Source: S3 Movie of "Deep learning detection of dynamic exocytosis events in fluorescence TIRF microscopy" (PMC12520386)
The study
The authors develop a neural network that finds exocytosis events in live-cell movies and test it against manual annotation and other detection methods, including in cells treated with drugs that interfere with secretion.

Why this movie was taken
It shows one of the drug conditions. An RPE-1 cell (human retinal pigment epithelial line) expresses VAMP7-pHluorin (green), a lysosomal exocytosis reporter whose pH-sensitive tag is quenched in acidic vesicles and fluoresces at neutral pH, for example when a vesicle fuses with the plasma membrane. TIRF microscopy images the region near the coverslip. Left panel: before treatment; right panel: after Bafilomycin A1 (100 nM, 60 min), a drug that impairs lysosomal pH homeostasis. The study imaged the same cell before and after. Each panel has its own clock (minute:second), from 00:00 to 01:00; zero on the right is not the moment of drug addition. The 164 frames are therefore about 0.37 s apart. Scale bars 10 µm.

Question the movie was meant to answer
Do the distribution of the VAMP7-pHluorin signal and its changes over time, including any exocytosis events, differ between the two conditions, and if so how?

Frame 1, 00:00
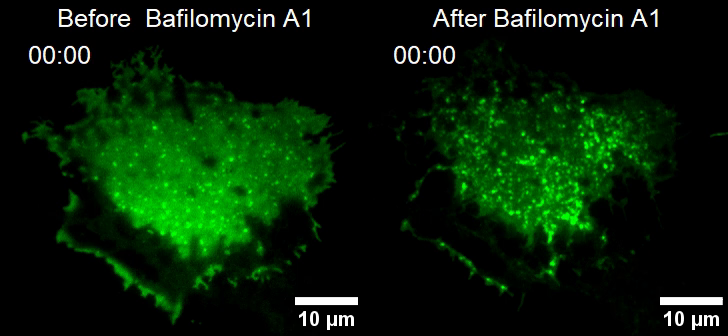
VAMP7 is a SNARE protein of late endosomes and lysosomes that helps them fuse with the plasma membrane. Its pHluorin tag faces the vesicle lumen, where the V-ATPase proton pump normally keeps it acidic and dark. Fusion exposes the tag to neutral medium, so an exocytosis event should appear as a sudden flash that spreads as VAMP7 diffuses into the membrane. Bafilomycin A1 blocks the V-ATPase, protons leak out, and the tag can light up without fusion.

Before treatment, VAMP7-pHluorin forms a nearly continuous sheet across the adherent underside and outlines the ruffled margins, as expected of a surface pool left by earlier fusions. The scattered faint spots within it could be endocytic clusters, weakly acidic vesicles or recent fusions; one frame cannot separate these. The dark gap inside the lower margin is probably membrane lifted beyond TIRF reach.

After an hour in the drug, the same cell holds many bright, crowded puncta over a dimmer sheet, most likely neutralised lysosomes and endosomes near the coverslip. The weaker surface signal could mean that retrieval outpaces delivery, but bleaching, altered adhesion or different display scaling could contribute. Bright puncta therefore do not count as exocytosis; only their behaviour over time can show fusion.

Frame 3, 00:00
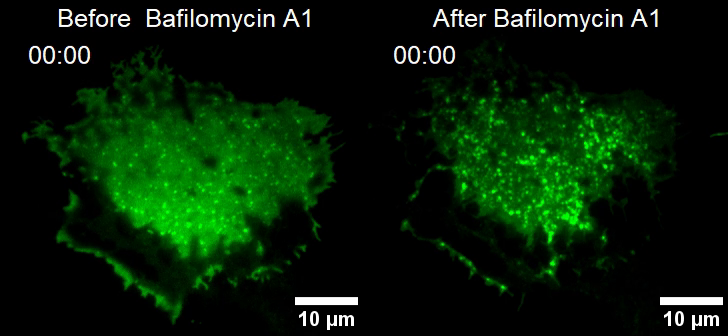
Most VAMP7 spots hold their positions over this interval of under a second in both conditions, so they are not fusions caught mid-burst. Two exceptions before treatment are a bright spot in the upper part of the adherent sheet and another just beside the central dark gap. Each loses about half of its excess brightness within one frame and a little more by the next. These could be the tails of fusions that opened before recording began, with VAMP7 diffusing away into the plasma membrane. Neither onset is recorded and no halo grows around them, so I cannot exclude vesicles leaving the TIRF field; reacidification after endocytosis normally takes seconds, so it is a less likely cause.

The untreated sheet also dims by about 6%, which probably reflects early bleaching or settling illumination rather than retrieval. After Bafilomycin A1, the crowded puncta persist without a clear flash and spread, which fits neutralised compartments that glow without fusing, though this interval is too short to compare fusion rates.

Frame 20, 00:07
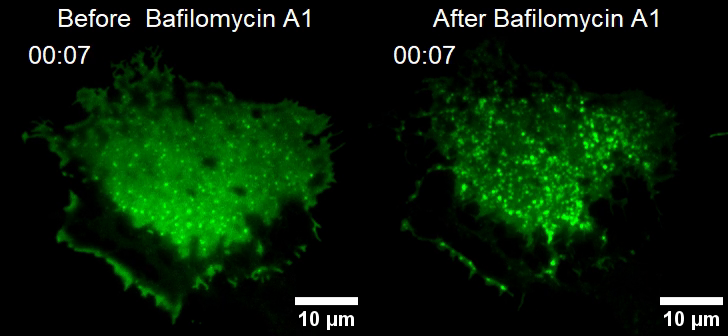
Before treatment, one VAMP7 carrier probably fuses with the plasma membrane. About 7 µm to the left of the central dark gap, a spot lights up within a single frame at 00:01 where only a faint one was present, stays above half its peak until about 00:04, and then fades to near its neighbours. A sudden rise in place fits an acidic lumen meeting neutral medium. The slow fade with little widening suggests that VAMP7 is held at the site for several seconds, as a narrow pore or a membrane cluster would do, although a vesicle lingering in the TIRF field remains possible. Two dimmer spots flash between 00:02 and 00:03, one high in the sheet and one near its left edge. Neither forms a halo, and the second shifts as it fades, so it is more likely a passing vesicle. Most other spots stay put, as endocytic clusters or docked compartments would.

After Bafilomycin A1, the puncta largely keep their pattern, with small shifts and brightness changes but no distinct flash. Fusion is not excluded, because a tag already bright inside the vesicle loses its dark-to-bright jump and the crowded background hides weak events.

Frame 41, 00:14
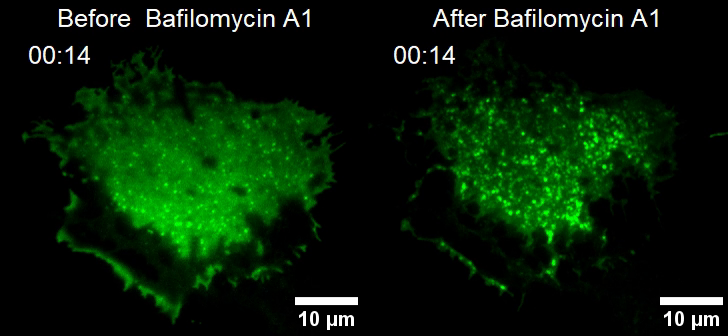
Before treatment, VAMP7 carriers are fusing repeatedly across the adherent underside. Three spots light up together within a single frame just before 00:08: near the lower edge, below and left of the central dark gap, and in the upper right lobe. The first two pass through a hazy stage as they fade over one to two seconds. At 00:09 another opens at the tip of the lower edge, stays bright for nearly four seconds, then loosens into a diffuse patch. At 00:11 one between the two dark gaps flashes and spreads in about a second, and another appears in the right part at 00:14. A loss of the bright centre while the surrounding membrane gains signal is what VAMP7 diffusing into the plasma membrane should produce, and a vesicle simply leaving the TIRF field would not. The remaining spots mostly stay in place.

After Bafilomycin A1, the neutralised compartments shift slightly and brighten or dim, while larger clusters and a short row of puncta persist. This fits vesicles tethered or confined near the membrane, with small changes in height altering their TIRF brightness. None flashes and spreads as the untreated carriers do.

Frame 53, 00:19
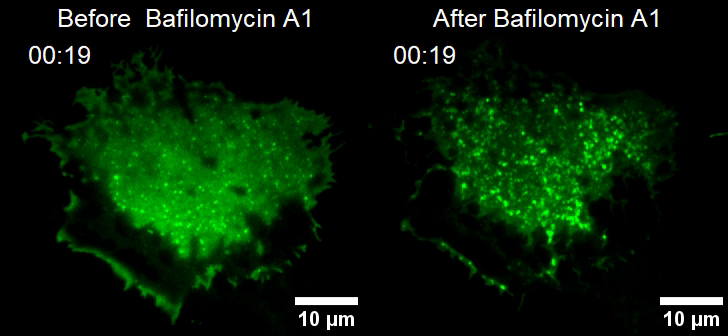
Before treatment, VAMP7 carriers keep opening onto the plasma membrane. About 6 µm left of the central dark gap, a spot flashes at 00:17 and fades over one to two seconds while haze grows around it. A second, slightly above it, appears at 00:18 and by 00:19 has become a faint hazy patch. Both fit VAMP7 diffusing into the surrounding membrane. Just before 00:19 a brighter spot lights up at the left edge of the adherent sheet within a single frame, where nothing comparable was visible. A rise in under half a second without a visible approach fits an acidic lumen suddenly meeting neutral medium; its decay has not been seen yet. Most other spots persist.

After Bafilomycin A1, the neutralised compartments keep their crowded pattern, with local jostling and no distinct flash. In a sparser patch left of the lower-central crowd, what had been separate puncta are now joined by a thin curved strand about 3 µm long. It could be a tubule drawn from an endosome or lysosome, or small vesicles lined up. As before, the lack of flashes cannot show that fusion has stopped.

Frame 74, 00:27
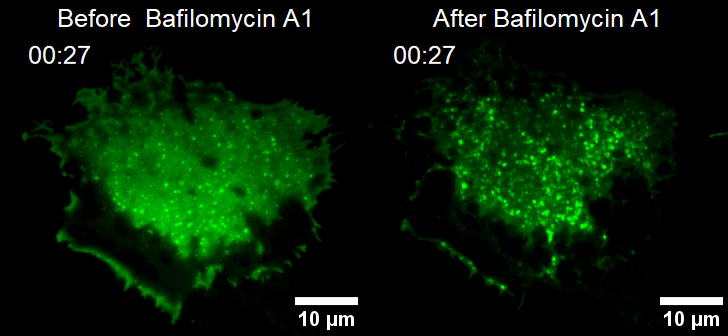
Before treatment, the VAMP7 carrier at the left edge of the adherent sheet shows itself as a fusion. Its spot stays compact and bright for nearly four seconds, swells into a broad haze at about 00:23, and has dispersed by 00:24. That order fits a lumen neutralised through an opened pore, with VAMP7 held at the site before it escapes into the plasma membrane. A pore that first stays narrow could explain the delay, but the pore itself is not resolved.

Several others follow. One above and left of the central dark gap opens at 00:21 and fades gradually over more than three seconds. One just below the gap flashes at 00:22 and spreads within about a second. At 00:24 two more open, a brief one left of the dark cleft and the brightest so far in the right part, which disperses in about two seconds with a passing halo. Two further flashes appear in the right part by 00:27. Fusion is thus scattered across the underside, with release times from under a second to several.

After Bafilomycin A1, the neutralised compartments persist and jostle, with no comparable flash and spread, though their brightness could mask one.

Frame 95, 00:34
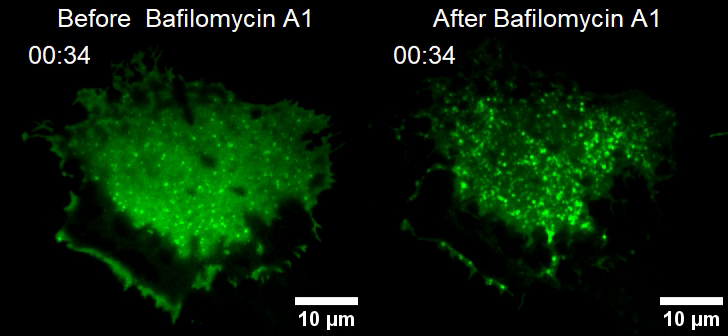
Before treatment, VAMP7 carriers go on fusing. At 00:27 one in the left part of the adherent sheet flares over two frames into a broad patch, and its signal moves outward to about 2 µm as the centre fades. At 00:28 the corner of the ruffled lower margin brightens at one point, so delivery is probably not limited to the main sheet. At 00:32 another just below and left of the central dark gap flashes, and haze surrounds it within a second. Most other spots stay put. Clathrin-coated structures would suit that persistence: in other work VAMP7 is retrieved from the surface by the clathrin adaptor Hrb (PMC2648964), though no coat is labelled here.

After Bafilomycin A1, one compartment probably fuses. Near the lower tip of the crowded region, small puncta flare for one frame at about 00:32; in the next they are gone and a haze spreads about 1 µm through the surrounding membrane, fading over two to three seconds. A neutralised vesicle can therefore still reveal fusion by emptying and spreading. Elsewhere the large left punctum, the close pair near the upper edge and the short central row keep their places, in keeping with tethering or confinement.

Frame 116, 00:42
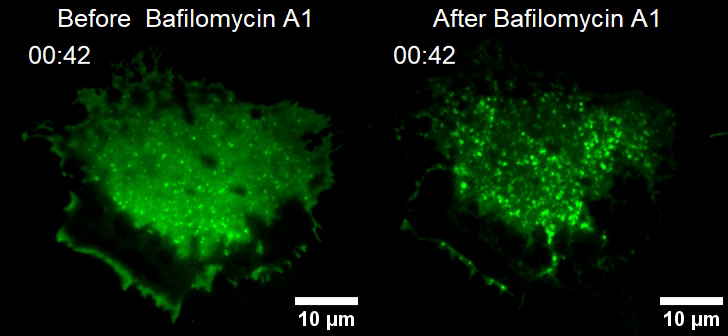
Before treatment, several more VAMP7 carriers open onto the plasma membrane in these eight seconds. At 00:36 one at the lower left edge of the adherent sheet flashes and fades in under a second, and at 00:37 one in the right part lights up and lasts about three seconds with little spread. At 00:39 another opens in the upper right. The most striking follows just before 00:40 close to the lower right edge: a spot rises within one frame, stays bright, and is surrounded by a growing haze that is still there at 00:42. A site that keeps its bright centre while VAMP7 leaks into the membrane around it fits a pore that stays open but restricts escape, although a larger carrier emptying slowly would look alike.

After Bafilomycin A1, the neutralised compartments still exchange little between regions: the large punctum at the left edge, the pair near the upper edge and the central row all remain, while their crowded neighbours flicker and shift slightly. Probably many are held by tethers or by dense cortical actin, neither labelled here. No punctum visibly bursts and spreads in this interval, but a fusion starting from an already bright lumen could pass unnoticed.

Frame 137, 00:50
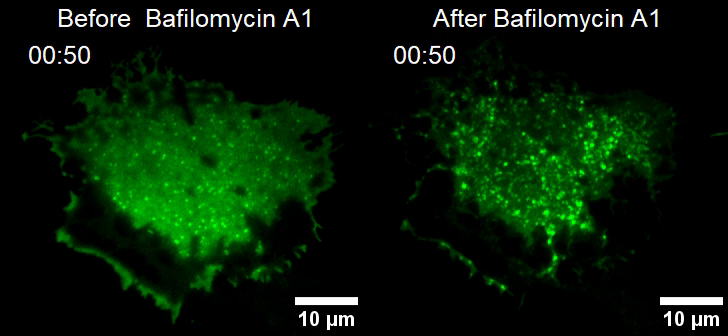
Before treatment, the lower edge of the adherent sheet gives the clearest two-stage fusion. The carrier at the lower right edge finishes dispersing by about 00:44. Farther along the edge, beside two standing spots, a bright patch appears within one frame just after 00:43, holds its shape for over two seconds, then swells at 00:46 into a haze reaching about 1.5 µm and is nearly gone by 00:48. The two neighbouring spots remain. Neutralisation thus comes first and escape of VAMP7 second, as if a narrow pore widened late. At 00:50 one more flash opens near the right lower bay.

After Bafilomycin A1, part of the neutralised VAMP7 membrane keeps a tubular form. The thin curved strand in the sparser patch left of the lower-central crowd, traceable at this site since about 00:15, is especially distinct from 00:44 to 00:50 and bends without breaking up for long. A tubule drawn along a microtubule from an endosome or lysosome would fit, as would the rim of a rounded compartment; tens of seconds of persistence make a chance line-up of vesicles less likely. I see no spreading cloud from it, so it is not evidence of fusion. The large left punctum and the central row still hold their places.

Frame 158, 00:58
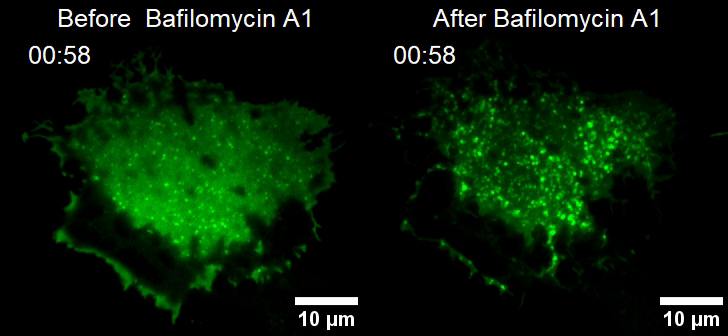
Before treatment, VAMP7 carriers fuse less often now but still recognisably. The flash near the right lower bay at 00:50 empties within about a second into a halo that spreads past 1 µm. At 00:56 a spot beside a standing one, below and left of the central dark gap, flashes and gives way to a similar halo. Bleaching of the sheet may hide weaker openings.

After Bafilomycin A1, the neutralised compartments stay confined: the large left punctum, the central row and the short upper row keep their places while smaller neighbours flicker. The curved strand bends and grows fainter after about 00:55 but can still be followed.

Across the minute, both place and behaviour differ. Before treatment, a surface sheet receives about 40 abrupt flashes, and the stronger ones on average lose their centre as signal spreads 1 to 2 µm into the membrane. Afterwards, luminous compartments jostle and only one, near 00:32, convincingly flares and spreads. Losing the acidic quench removes the dark-to-bright jump, so fewer flashes are expected even if fusion continues. The drug's effect on fusion rate therefore remains open, and bright puncta could easily be miscounted as exocytosis.

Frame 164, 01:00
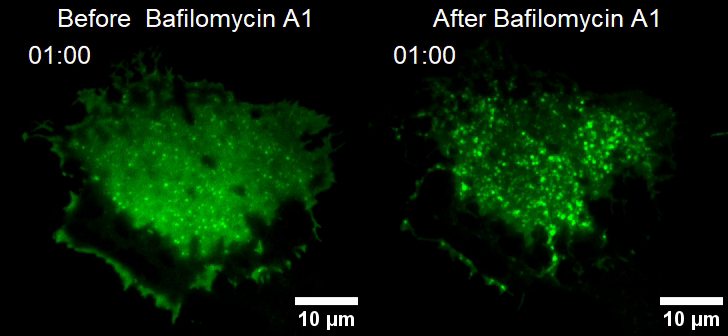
Neither condition shows a clear new fusion in these last two seconds. Before treatment, the VAMP7 surface pool and its spots stay in place, and no carrier flashes and spreads. Openings came every second or two earlier in the minute and less often lately, so a lull this short says little. After Bafilomycin A1, the neutralised compartments keep their arrangement: the large left punctum and the central row do not move, the curved strand is faint but still traceable, and small neighbours shift or flicker slightly, as tethered or confined vesicles would.

The cell's lower margin also stays as it was in each condition, a broad ruffled band before the drug and a thin, beaded strand after it. That lasting difference fits less VAMP7 in the surface membrane, but the margin may also have thinned or lifted during the hour between recordings, which this movie does not show. Such a steady pattern supports reading most bright puncta after the drug as standing neutralised compartments rather than exocytosis in progress, and it leaves the fusion rate unresolved.

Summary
VAMP7 helps late endosomes and lysosomes fuse with the plasma membrane. Its luminal pHluorin stays dark while the V-ATPase keeps the lumen acidic, and fusion exposes it to neutral medium. Before treatment, VAMP7 forms a surface sheet with mostly stationary spots. About 40 further spots light up within roughly a frame and fade over about one to five seconds, scattered over the underside. Averaged over the brighter ones, the centre fades while signal spreads 1 to 2 µm into the surrounding membrane, as fusion predicts. Clear examples are the left edge (00:19, spreading at 00:23), the left part at 00:27, and the lower edge at 00:40 and 00:43.

After Bafilomycin A1, crowded puncta dominate throughout, most likely compartments neutralised as protons leak out behind the blocked pump. Large puncta and short rows hold their places while smaller neighbours jostle. One compartment near the lower tip flares, empties and spreads at about 00:32, a probable fusion. A curved strand, possibly a tubule, is traceable from about 00:15 to the end.

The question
The movie answers this partly. Distribution clearly differs in this cell: a surface sheet with faint spots before, bright crowded puncta over a dimmer sheet after, in every frame. Dynamics also differ: before treatment, abrupt flashes recur throughout (about 35 of them by 00:40, fewer later); afterwards, puncta persist and jostle, with one convincing flash and spread. Crowding alone does not explain this, since flashes as strong as those before would mostly stand out after the drug; flashes about half as strong would more often be missed, and display scaling may differ. Whether the drug changes the fusion rate itself is not answered: neutralised vesicles lose the dark-to-bright jump, so unseen fusion is not absent fusion. One cell without a vehicle control also cannot separate the drug from elapsed time or bleaching.

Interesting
1. Release seems to follow two courses before treatment: some spots spread within about a second, while others (00:09, 00:19, 00:43) hold for over two seconds before spreading. A pore that widens late could explain this. In fibroblasts, synaptotagmin VII restricts lysosomal pore expansion, and without it that restriction is lost (PMC439782). Confidence is moderate for the two-stage timing, low for the pore. Faster TIRF with a red luminal cargo and brief external acid pulses would test it.

2. The curved strand after the drug lasts about 45 seconds, which favours a tubule or the rim of a rounded compartment over a chance line-up of vesicles. Confidence is moderate for persistence, low for identity. Super-resolution imaging with labelled microtubules and LAMP1, with and without nocodazole, would distinguish them.

3. The lower margin is a broad band before and a thin, beaded strand after, and the sheet is dimmer. Surface VAMP7 may be depleted by retrieval outpacing delivery, or the margin may have thinned or lifted. The difference is clear, its cause uncertain. A surface-only antibody against the exposed tag, a second membrane marker and vehicle-treated cells followed through the hour would test this.

